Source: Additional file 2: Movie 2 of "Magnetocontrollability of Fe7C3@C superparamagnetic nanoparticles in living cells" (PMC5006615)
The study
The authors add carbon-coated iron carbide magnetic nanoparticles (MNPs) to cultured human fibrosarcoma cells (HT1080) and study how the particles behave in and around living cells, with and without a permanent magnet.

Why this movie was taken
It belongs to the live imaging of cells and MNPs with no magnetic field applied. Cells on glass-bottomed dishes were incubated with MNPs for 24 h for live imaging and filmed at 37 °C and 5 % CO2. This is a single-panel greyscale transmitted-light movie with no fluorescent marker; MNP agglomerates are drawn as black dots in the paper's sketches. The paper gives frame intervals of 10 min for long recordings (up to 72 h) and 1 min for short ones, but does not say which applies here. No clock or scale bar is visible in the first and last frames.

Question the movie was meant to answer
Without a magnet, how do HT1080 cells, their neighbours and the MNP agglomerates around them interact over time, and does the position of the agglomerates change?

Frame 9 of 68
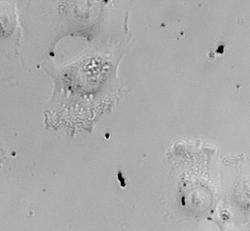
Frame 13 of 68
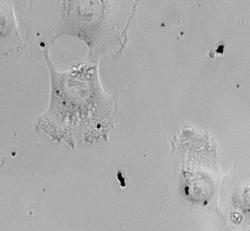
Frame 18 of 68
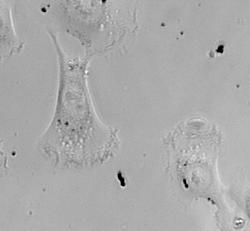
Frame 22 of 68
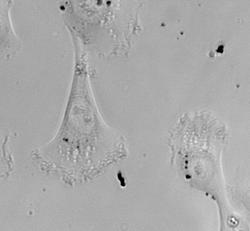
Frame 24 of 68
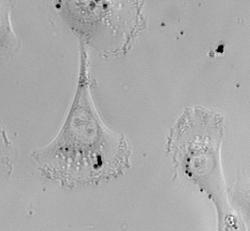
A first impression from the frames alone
Large agglomerates are swept inward and then lost in one step, repeatedly. Seen: agglomerates that were fixed on the glass move inward once a ruffling front touches them, then disappear near frames 3-4, 14-16, 25-27 and 52-54 while nearby particles stay dark and sharp. Established: surface-bound beads can ride retrograde actin flow, and uptake should not abolish absorbance. Inference: these agglomerates stay on the upper surface and detach where flow slows or the cell thickens, so contact and transport do not amount to uptake. Repetition in two cells makes it more than an accident, although the cause of release (weak adhesion, active ejection, fluid shear) is open.

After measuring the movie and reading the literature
Cells pick up clumps, then lose them
In one movie, all five clumps of magnetic particles that crawling cancer cells were seen to pull off the glass vanished from view within one to three frames of being dragged inward, so touching and dragging a clump is not by itself proof that the cell took it in; where the clumps went was not seen.

What is missing comes first: no focal series, membrane marker or measured field and flow exists for this movie, so uptake, release and its cause are untested.

The authors describe HT1080 cells as collecting and internalising nanoparticle agglomerates from the dish. The first reader noticed that in Movie 2 agglomerates are swept in and then disappear. The pixels bear this out. Four sat still on the glass, one for 51 frames, until a ruffling front reached them; each then moved 12-23 px per frame toward the cell interior and was gone at frames 3-4, 14-15, 25-26 or 53-54. A small fifth, on a left-edge cell, moved at frame 19 and was gone at 20. So 5 of 5 taken from the glass, on three cells, vanished within one to three frames.

In the four measured cases darkness in a 20-px disc fell by at least the agglomerate's own mass, which disfavours defocus, though cell movement adds to some drops and the last one dimmed by about 20 % beforehand. Small internal particles and a bright neighbour of the last agglomerate stayed visible. Loss came in 4 of 8 on-cell intervals and 1 of 103 on glass, a post hoc count that omits kept agglomerates.

The best reading is failed capture: the clump is held outside, carried rearward and leaves before engulfment. Rearward carriage with actin is established for beads; the rest is inference. The reader's proposed site, where flow slows or the cell thickens, fails for two of five, lost one frame after contact.

Several results count against a general rule. An agglomerate taken from a neighbouring daughter cell is kept to the end. In Movie 1, also without a magnet, one is held nine frames and another at least nine, and two small particles dim ambiguously. Released clumps of this size should sink in seconds (Stokes estimate), yet none resettles in view, so flow or an unstated pull may carry them off. One clump at the frame edge, with no cell contact visible, left at the same step as the first loss. The caption states no field.

Timing is inferred: Fig. 1 labels match Movie 1 at about 10 min per frame; Movie 2 has no clock.

The paper reports collection, surface reappearance and magnet-driven removal, not this loss. The nearest opened paper reports that beads above about 5 um are not internalised and are pushed away. What is left as new is inward drag followed by disappearance, in one movie: a modest caution against scoring contact as uptake.

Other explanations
1. Defocus: still on the cell but lifted out of focus (about 15 %). For: E dims by about 20 % first; a Movie 1 particle dims over the cell; no resettling. Against: 20-px signed darkness falls by at least the agglomerate's mass in A, C, D, E, no broad ghost is found, none returns.
2. Uptake then break-up below resolution (about 10 %). For: perinuclear specks and D's residual. Against: dark mass lost in one interval, including 10.1 at D.
3. Active ejection or exocytosis, as in Fig. 8 (about 5 %). Against: A and F go within one frame of first movement.
4. Transfer to another cell (under 5 %). Against: no matching gain; the rise in the upper cell at frames 26-27 is gradual entry across the top edge.
5. Splice, drift or exposure (under 2 %). Against: fixed particles and medians continuous.
Within the best explanation, what carries the clump off is open: bulk flow, or a stray or unstated magnetic pull. For an outside force: no resettling; B left at the same step as A. Against a magnet: the caption says no field and other glass-bound clumps stay put. A cell below the frame may have taken B.

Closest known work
Nearest: PMC5691206 (opened, keyword passages). Migrating cells clear beads from a substrate; beads above about 5 um are not internalised and, in preliminary observations, are pushed away by the spreading film. Same: moving cells fail to engulf large substrate particles. Left as new: here clumps are first drawn inward over single cells and then vanish, 5 of 5 from glass in one movie.
PMC5299216 (opened, keyword passages). Beads on 3T3 lamellipodia move rearward at 46 nm/s, actin at 51 nm/s. Same: inward carriage. Differs: bead placed by optical trap; no loss in the passages read.
PMC5006615 (source, opened). Surface agglomerates leave under a magnet; here no field is stated.
PMC3843813 (search listing only, not opened). Agglomerates in surface-connected compartments that are not truly intracellular.
PMC6364403 (search listing only, not opened). Long-term imaging of Fe@C particles in a magnetic field.

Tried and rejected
Equal loss on bare glass: not supported, one ambiguous edge loss. Defocus: disfavoured, not excluded. Strict size rule: rejected; mass 5.2 kept in Movie 2, 2.8 held 9 frames in Movie 1, while small F is lost. One fixed position of loss: rejected (A and F near the front). Resettling nearby: none of that size found, but the search covers only this field and needs a spot static for 3 frames. Movie 5 static-spot screen: mixed cell-borne and glass-borne spots, not used. A last zoom on Movie 1 frames 62-67 was not obtained (call limit), so the end of its large agglomerate is unresolved. Literature: 6 searches and two other papers read in passages; absence from print is not established.

